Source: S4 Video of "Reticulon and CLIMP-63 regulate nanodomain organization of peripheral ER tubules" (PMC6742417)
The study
The authors use STED super-resolution microscopy of cultured mammalian cells to look at fine structure along thin peripheral ER tubules, and change the levels of the ER-shaping proteins RTN4 (reticulon 4) and CLIMP-63 to test what they do there.

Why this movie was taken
It is the knockdown part of the high-speed live imaging. Live COS-7 cells were transfected with control siRNA (siCTL), siCLIMP-63 or siRTN4, then with ERmoxGFP, a GFP reporter that fills the ER lumen (shown in grey; brighter means more reporter). The frames show three side-by-side strips, each with a roughly vertical tubule. The caption lists siCTL, siCLIMP-63, siRTN4, probably left to right, but no labels are visible in the frames seen, so this order is unsure. Imaging was at 37°C, 40 ms per frame for 4 s, played at 10 frames per second. The recorded regions were 3.84 µm squares; the strips may be cropped, and no scale bar is visible.

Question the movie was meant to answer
How is the lumenal reporter distributed along single ER tubules over time, and does this differ between the three siRNA treatments?

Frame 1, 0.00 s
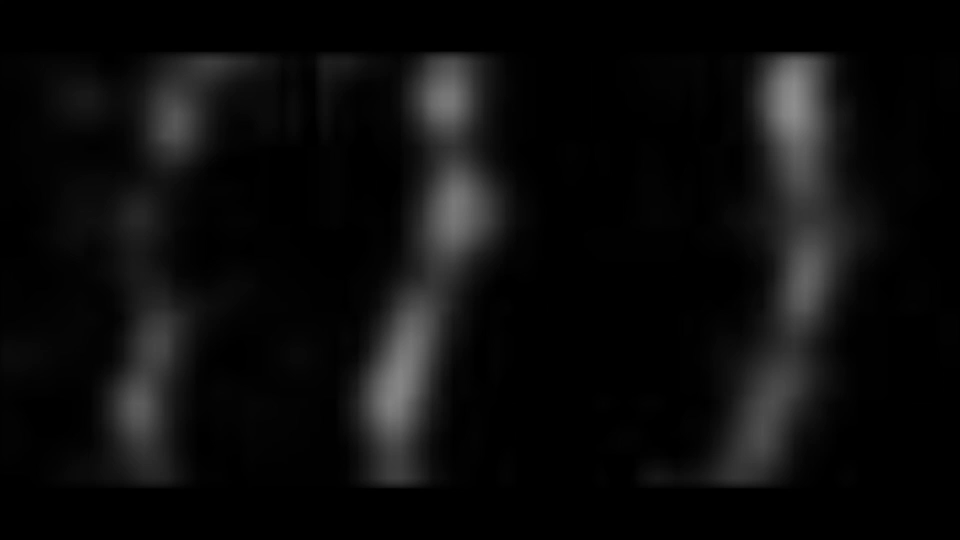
Each strip holds one peripheral ER tubule, a membrane tube whose lumen is continuous with the rest of the ER network and carries soluble proteins. From other work, RTN4 inserts hairpins into the cytosolic side of the membrane and favours high curvature, keeping tubules narrow, while CLIMP-63 spans the membrane with a lumenal coiled coil thought to act as a spacer, best known in ER sheets. ERmoxGFP is soluble in the lumen, so its brightness reports roughly how much lumenal volume lies at each point. The knockdowns ask whether losing either protein changes that distribution.

At this instant the lumen is unevenly filled in all three tubules. The left one, probably control, has reporter-rich stretches toward both ends, separated by a long, very faint segment. The middle one, possibly siCLIMP-63, has three reporter-rich stretches joined by short, dimmer necks. The right one, possibly siRTN4, looks more continuous, with shallower dips. Residual signal in the necks suggests constriction rather than breaks, although a tubule tilting out of focus would also dim. Reporter expression varies between cells, so absolute brightness cannot be compared across treatments, and one frame cannot tell lasting domains from lumenal content in transit.

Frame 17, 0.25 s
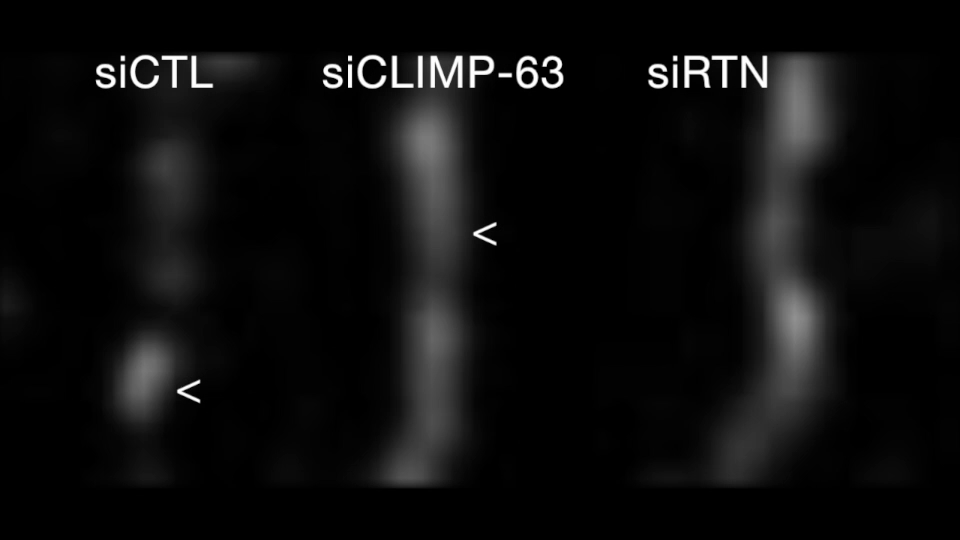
Lumenal reporter is redistributed along all three tubules from one exposure to the next, but some places stay favoured. Labels now confirm the order: control, siCLIMP-63, siRTN. Arrowheads mark one site on the control and one on the siCLIMP-63 tubule, and none on the siRTN tubule; in the study's companion overexpression movie such marks show sites of stable reporter distribution.

In the control, the domain at the arrowhead is fuller than the tubule's average in five of the six exposures; it splits, dims at 0.20 s, and is compact again at 0.25 s, while the lumen above is mostly fainter apart from a brief bead at 0.11 s. The siCLIMP-63 tubule loses its initial three-part pattern and looks more evenly filled, though the stretch just below its arrowhead stays the dimmer part. The siRTN tubule beads, opens a nearly dark gap at 0.12 s, and is filled again by 0.20 s, so it is not reliably more continuous than the others.

Such quick refilling argues against fission. Soluble lumenal GFP can diffuse several hundred nanometres in 40 ms, so local narrowing and widening could displace it this fast. Sideways and focal motion, plus few photons per exposure, could produce much of the same flicker, and no treatment difference is yet secure.

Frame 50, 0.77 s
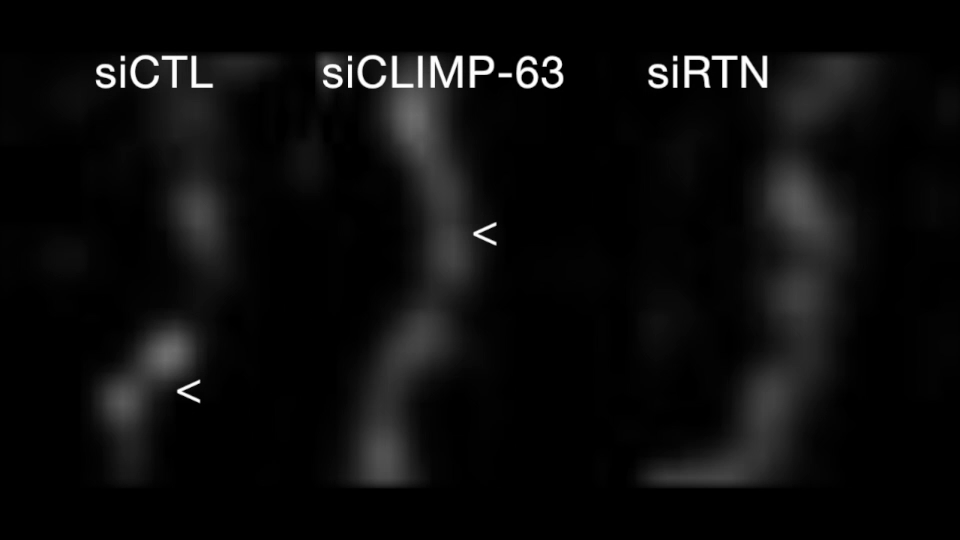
The lumen in all three tubules keeps switching between beaded and more continuous filling, with the pattern changing at nearly every exposure, while the tubules themselves bend.

The control remains the most broken up. Near its arrowhead, lumenal reporter sits in two domains at 0.34 s, spreads into a faint continuous arc at 0.50 s, gathers into one bright, compact domain at 0.53–0.56 s, and is again in two adjacent domains at 0.77 s. The siCLIMP-63 tubule beads at 0.34 s and 0.59 s but is nearly continuous at 0.50 and 0.69 s; its dips fall mostly just below the arrowhead, so that neck may be a standing feature. It ends in a shallow S-bend, still well filled. The siRTN tubule kinks sideways, has a dim stretch midway at 0.42–0.50 s, then refills.

Recurring domains near the control arrowhead could mark a site that tends to widen, but neither knockdown abolishes beading. Tubule undulation, probably thermal or motor-driven, could mimic some dips by shifting lumen out of focus, and photon noise remains a contributor.

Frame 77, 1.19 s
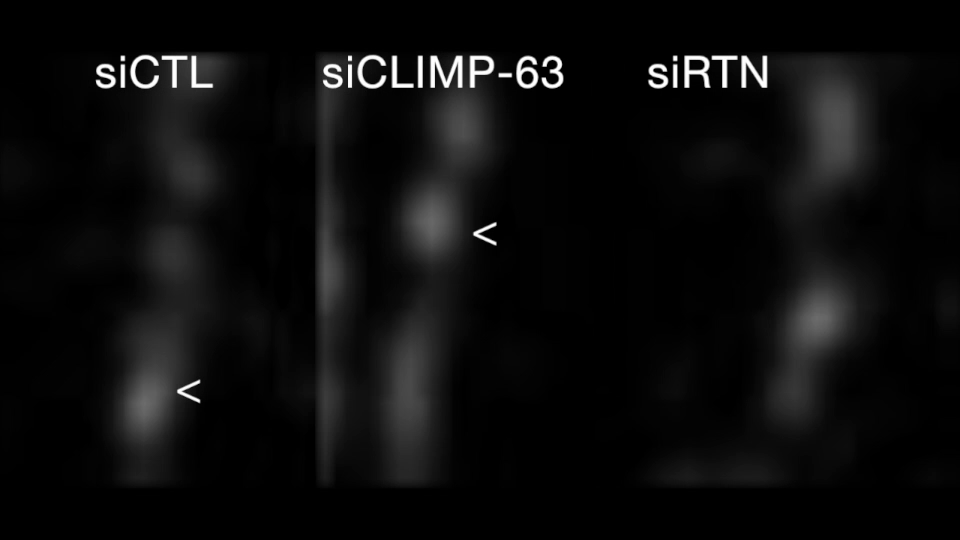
The control tubule keeps regathering lumenal reporter at one site: a domain near its arrowhead lengthens, splits into a row of small beads at 1.05 s, and is compact again at 1.12 s, and the site is fuller than the tubule's average in every exposure here. That strengthens the idea of a site that tends to widen, even though the filling around it keeps changing shape.

The siCLIMP-63 tubule goes from nearly even filling at 0.84 s to a distinct domain beside its arrowhead, which shifts along the tubule between 0.97 and 1.12 s and lies slightly back at 1.19 s, with a dim neck below. It may be one mobile swelling or several brief ones. A neighbouring ER element, probably another tubule, drifts into the strip's edge.

The siRTN tubule beads strongly at 0.91 s, then fills a broad spindle at 1.05 s that is gone by 1.12 s. In other cells, tubules without RTN4 are wider on average (about 119 versus 94 nm; PMC10373298), so lost curvature support could permit such widening, but sideways motion during the exposure could mimic it. This tubule is sometimes as broken up as the control, so the control is more uneven only on average.

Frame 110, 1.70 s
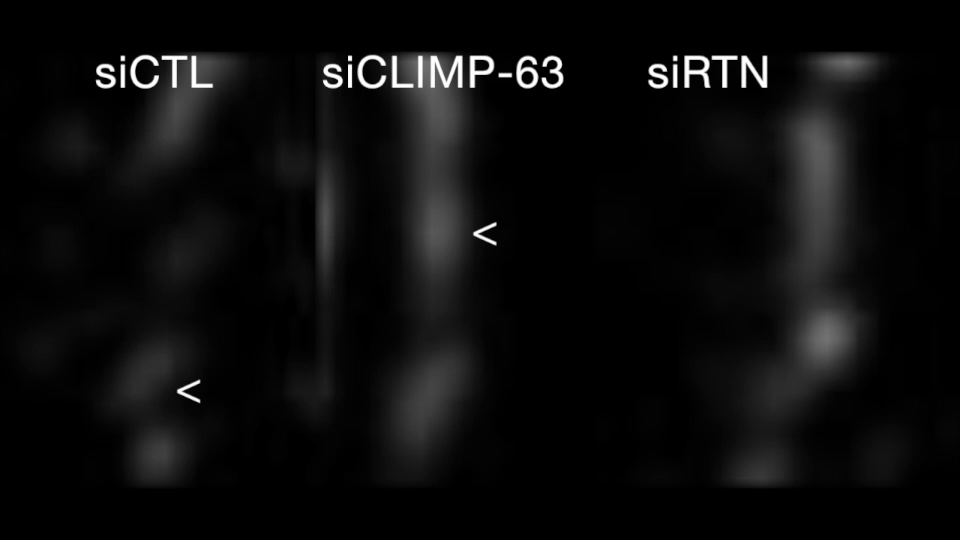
Lumenal reporter keeps gathering and dispersing from one exposure to the next, but some places along the tubules are filled far more often than others. In the control, the site near the arrowhead spreads into a faint continuous stretch at 1.28 s, is compact again at 1.36 s and filled at 1.62 s. By 1.70 s it has dimmed, with a brighter bead just beyond it, yet it has been fuller than the tubule's average in 36 of the 38 exposures so far: a lasting preference under a flickering pattern.

The siCLIMP-63 tubule has nearly even filling at 1.36 s, regains a domain beside its arrowhead by 1.38 s, and fills it most strongly at 1.47–1.53 s. The site stays well filled to the end of the interval, about 0.3 s, so this swelling outlasts single exposures and sits where the arrowhead marks.

The siRTN tubule bridges its dim midsection by 1.44 s, beads at 1.53 s, and ends with one long filled stretch and a bead at a bend. Beading thus persists after either knockdown, perhaps from membrane fluctuations or other shaping proteins, though residual RTN4 or CLIMP-63, photon noise and tubule motion could contribute.

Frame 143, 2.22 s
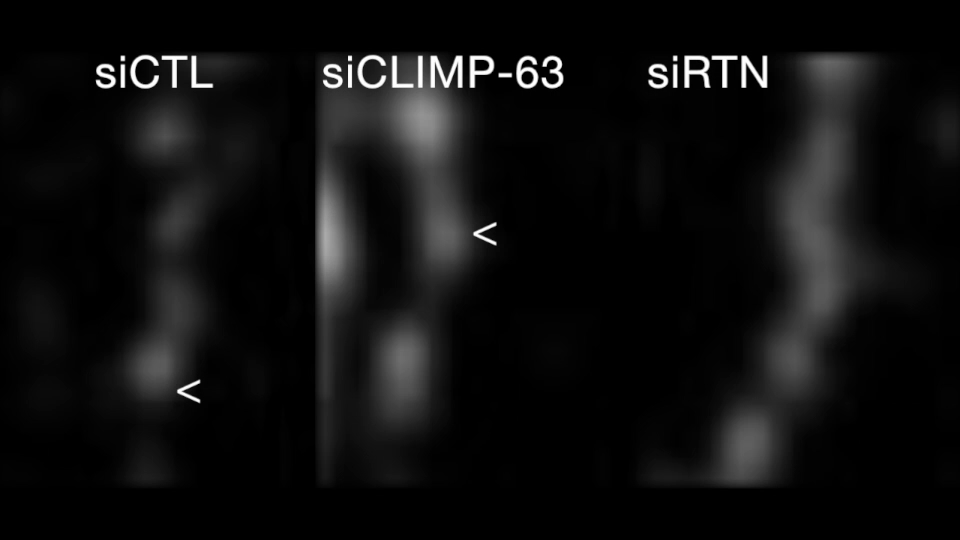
The lumen in all three tubules is still being refilled and thinned out from one exposure to the next, with no lasting shift in either knockdown. In the control, reporter fills an elongated domain beside the arrowhead at 1.78 s, is fainter there at 2.05 s, sits in two beads on either side at 2.12 s, and is compact nearby again by 2.17–2.22 s, so this favoured site loses its contents only briefly.

The siCLIMP-63 lumen lies mostly above its arrowhead at 1.89–1.97 s and extends to it as the tubule bends at 2.05 s. By 2.22 s it is in separate domains with a nearly dark neck. That neck lies just below the arrowhead, where the lumen has been dimmer than average in 48 of 49 exposures so far. Two standing reporter-rich stretches separated by a standing neck, each flickering, therefore fit better than a swelling that travels. Faint signal now bridges to the neighbouring element, possibly a tubule junction or just overlap.

The siRTN tubule beads at 1.88 s, concentrates reporter in a very bright bead at 2.00 s, kinks sharply at 2.12 s, then fills almost continuously, so bending probably accounts for some apparent gaps.

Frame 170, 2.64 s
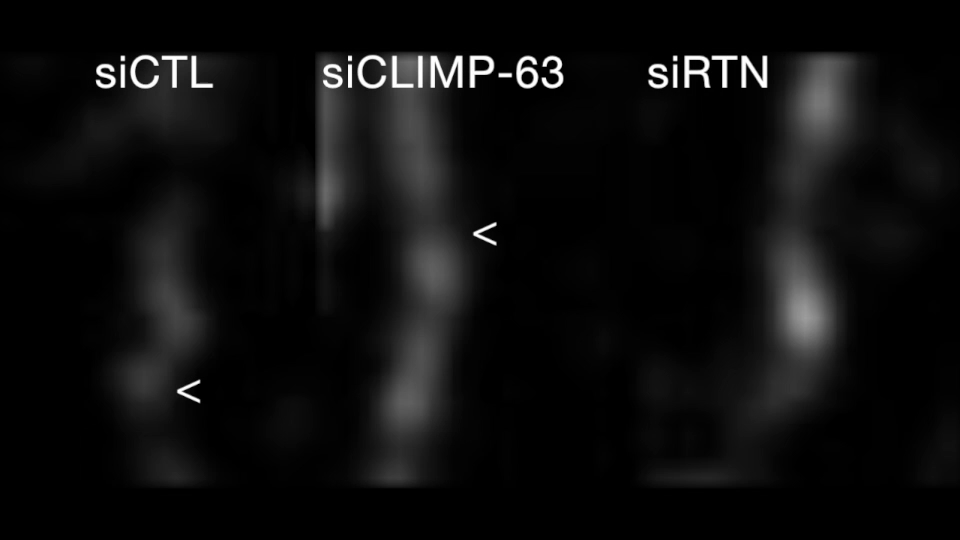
The lumen in all three tubules goes through another cycle of beading and refilling, and neither knockdown stops it. At 2.44 s reporter sits in separate beads in every tubule, yet by 2.56 s the siCLIMP-63 tubule is almost evenly filled and the siRTN tubule is continuous for most of its length. In the control, the favoured site lies between two beads at 2.44 s, regains a bright domain at 2.59–2.61 s, and holds only a weak one at 2.64 s.

The siCLIMP-63 lumen refills its nearly dark neck by 2.28 s, which again argues for constriction or defocus over fission. A domain then forms beside its arrowhead, compacts at 2.44 s and spreads, and the neck below is nearly dark again at 2.45–2.48 s, so it reopens and recloses in place. The bridge to the neighbouring tubule disappears, reappears farther along at 2.50 s as the two approach, and is lost by 2.56 s, so overlap or brief contact now seems likelier than the stable junction I suggested.

The siRTN lumen ends with a reporter-rich spindle midway and a dimmer stretch beyond. Because such swellings come and go in the other tubules too, this one cannot be credited to RTN4 loss.

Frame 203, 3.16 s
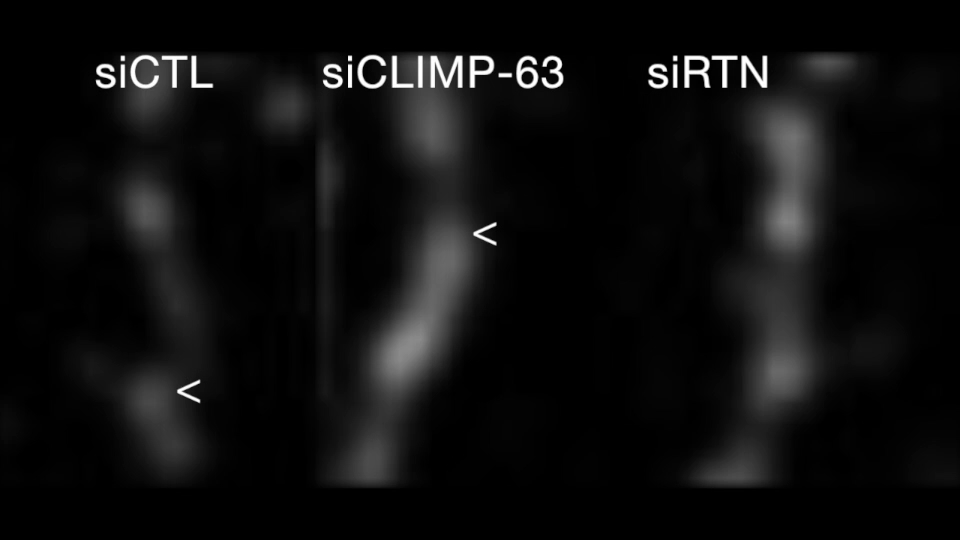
Lumenal filling keeps changing at each exposure in all three tubules, so the ER's beaded pattern flickers with or without either knockdown. The control's favoured site fills strongly at 2.81 s, its most compact domain in this interval, weakens by 2.91 s, refills, lies in a dim gap at 3.06 s and is filled again at 3.16 s. It has been fuller than the tubule's average in 63 of 69 exposures so far, which fits a place that tends to stay wide rather than a sealed compartment.

In the siCLIMP-63 tubule, the fullest stretch lies above the arrowhead at 2.81 s and well below it by 3.06 s, and at 3.16 s the usually dim neck between them is filled. Across the exposures so far the two stretches do not rise and fall in opposition, so each probably varies on its own; a travelling swelling or a simple swap of contents is not needed.

The siRTN lumen forms a row of four beads at 2.72 s, fills long stretches at 2.91 s, then beads again. A bead seen midway at 3.06 s is replaced by a dim stretch at 3.16 s. Such beading suggests RTN4 is not essential for it here, though residual protein, other reticulons or photon noise could contribute.

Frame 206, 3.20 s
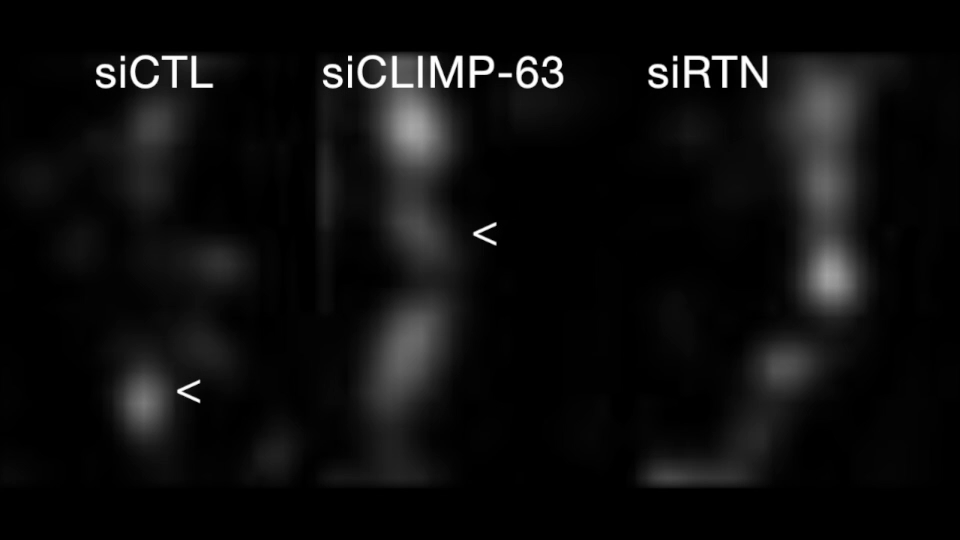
All three tubules show a new filling pattern after a single exposure, so the switch between continuous and beaded lumen is as fast as this imaging can resolve, or is partly photon noise, which also renews every exposure. In the siCLIMP-63 tubule, the long stretch running down from the arrowhead thins to a dim segment with a nearly dark neck below it, while the domain above brightens and the lower one stays in place. Local narrowing that pushes soluble reporter into a neighbouring swelling would fit, though a focal shift could mimic it.

The control's favoured site becomes compact and brighter again, while the lumen above breaks into faint patches hardly brighter than specks lying off the tubule, so their shapes should not be read as lumen shape.

The siRTN tubule gains a strong bead in its previously dim midsection, keeps its lower bead and kinks between them. Its upper part moves sideways by about a bead's width, so the new bead could be refilling or an existing swelling carried along. Strong beading therefore still occurs after either knockdown.

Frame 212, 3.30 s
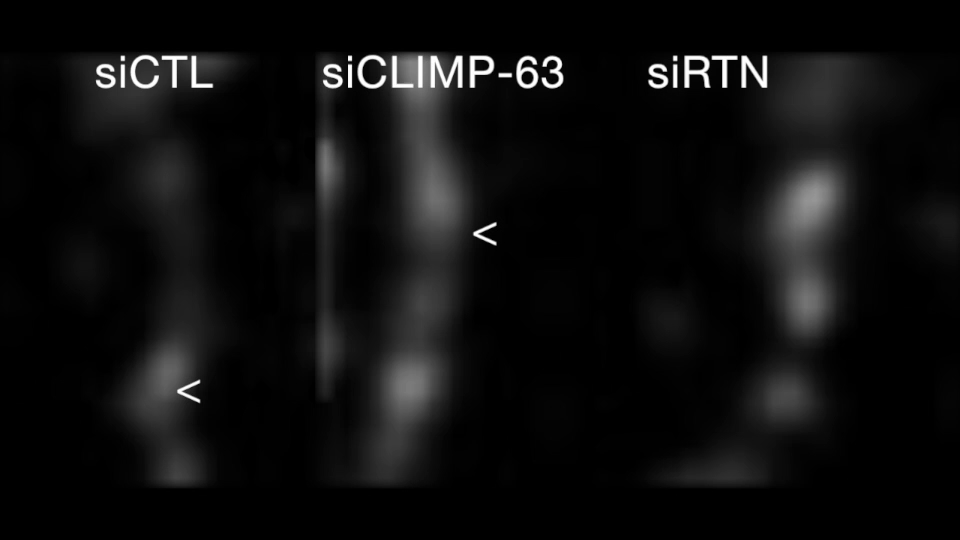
The lumen in each tubule is rearranged over just two successive exposures, and the three patterns do not change in step. In the control, the favoured site loses its compact domain by 3.25 s as a faint continuous arc appears above it, then refills as a longer domain by 3.30 s. The arc suggests that the patchy stretch at 3.20 s was still connected.

The siCLIMP-63 lumen fills its nearly dark neck by 3.25 s and stays continuous, with domains near the arrowhead and farther down, so the neck was a brief constriction or focal shift rather than fission. The neighbouring tubule, brighter at the strip's edge, also looks beaded.

The siRTN tubule's upper part becomes broad but dim at 3.25 s, then resolves into two strong, joined beads. A truly wider lumen should hold more reporter, so movement or defocus explains that broadening better than loss of curvature support. Beading persists after either knockdown.

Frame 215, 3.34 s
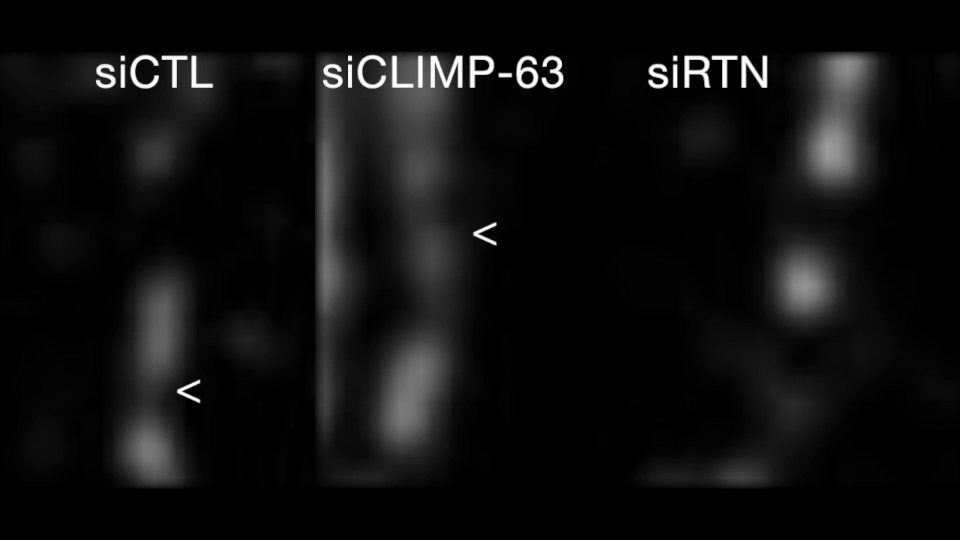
Within a single exposure step, filled and thin places along the lumen swap in all three tubules, so a site can look reporter-rich in one exposure and neck-like in the next, about 40 ms later. In the control, the favoured site becomes a dim neck between a longer domain above and a compact bead below. Its contents may have been squeezed to both sides, or the swellings may have shifted along the tubule; a single exposure with few photons cannot tell.

The siCLIMP-63 lumen weakens near its arrowhead while the lower domain lengthens and brightens. Exchange between neighbouring swellings would fit this step, but independent variation of the two would look the same. The adjacent tubule fills more continuously.

The siRTN lumen loses the link between its two joined beads, leaving a nearly dark gap. The lower bead of the pair persists, the bead below it almost vanishes, and a strong bead joins a newly bright stretch above. That stretch was broad and dim before, so refocusing probably contributes. Tight beading with deep apparent constrictions therefore still occurs after RTN4 knockdown, but earlier gaps here refilled, so this one need not be fission.

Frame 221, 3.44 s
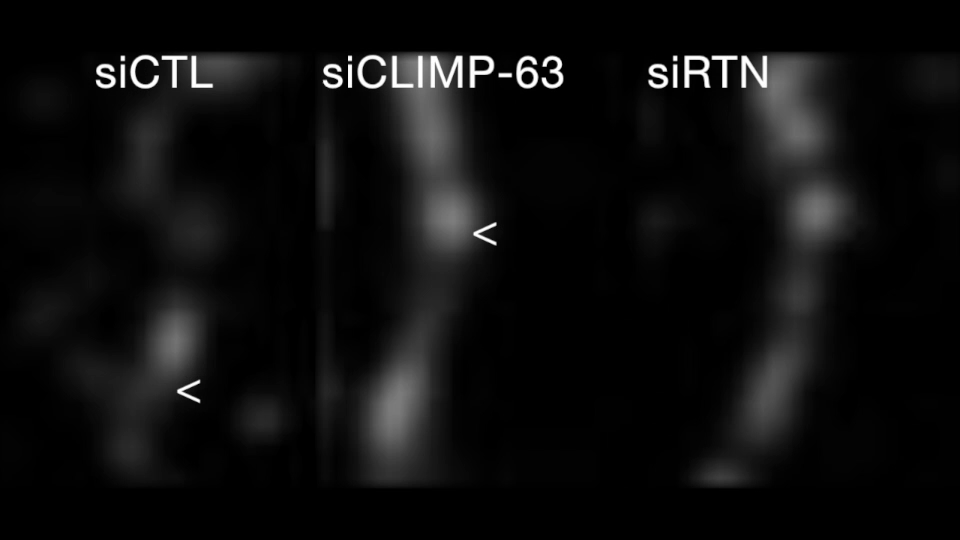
The siRTN lumen reconnects across its nearly dark gap within two exposures, so that gap was a deep constriction or focal shift rather than fission. By 3.39 s its upper stretch has lengthened almost to the next bead, which trails dim signal below. By 3.44 s reporter reaches through a bead and a dimmer segment into a refilled lower spindle. The bright beads dim as the lumen between them fills, as expected if soluble reporter spreads out of swellings, though the tubule also shifts sideways and kinks, so refocusing probably contributes.

The siCLIMP-63 lumen refills beside its arrowhead as a long domain, which then compacts into a bead at a bend while the lower domain also shortens. Both swellings form together here, so simple exchange between them, which I favoured at 3.34 s, does not explain this step.

The control's favoured site refills weakly as its neighbouring domains disperse, then a compact domain forms just above it. Beading and refilling therefore continue in all three tubules.

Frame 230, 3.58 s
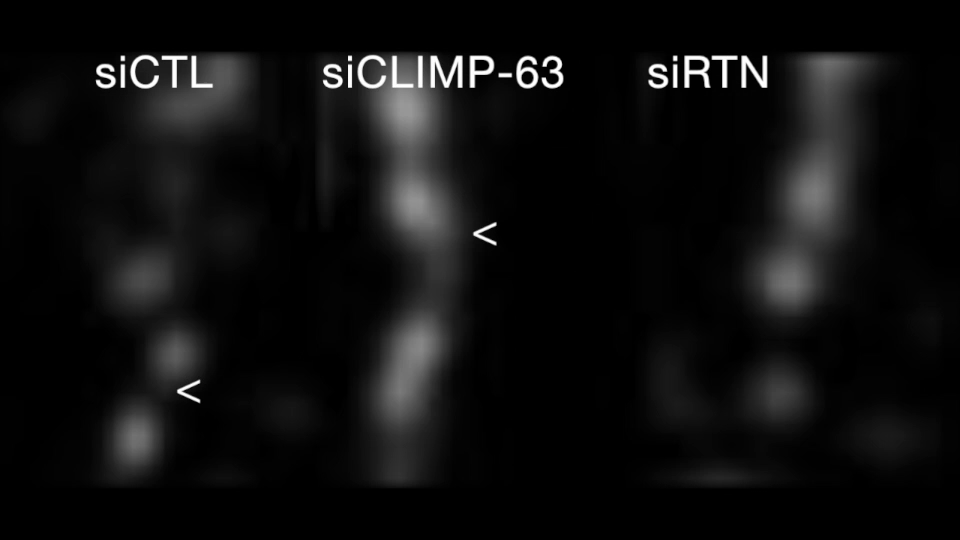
The lumen passes through another round of filling and constriction, and the two knockdown tubules briefly do so together: both are almost continuous at 3.53 s, then beaded at 3.58 s. Since these are separate recordings, that match is coincidence.

In the control, reporter breaks into a zigzag of beads at 3.48 s, then occupies two beads joined by a thin, curved, dim neck. That visible link supports swellings along one connected lumen rather than separate vesicles. By 3.58 s there are three beads, two flanking the favoured site, which itself is dim.

The siCLIMP-63 lumen empties beside its arrowhead at 3.48 s while the lower domain persists, refills there as the tubule bends, then gathers in two beads above and a long domain below a dim neck.

The siRTN tubule straightens, kinks with a bead at the bend, then shows a nearly dark gap and little signal beyond its last bead. Deep constriction or defocus could explain this, so strong beading still does not appear to require normal levels of either protein.

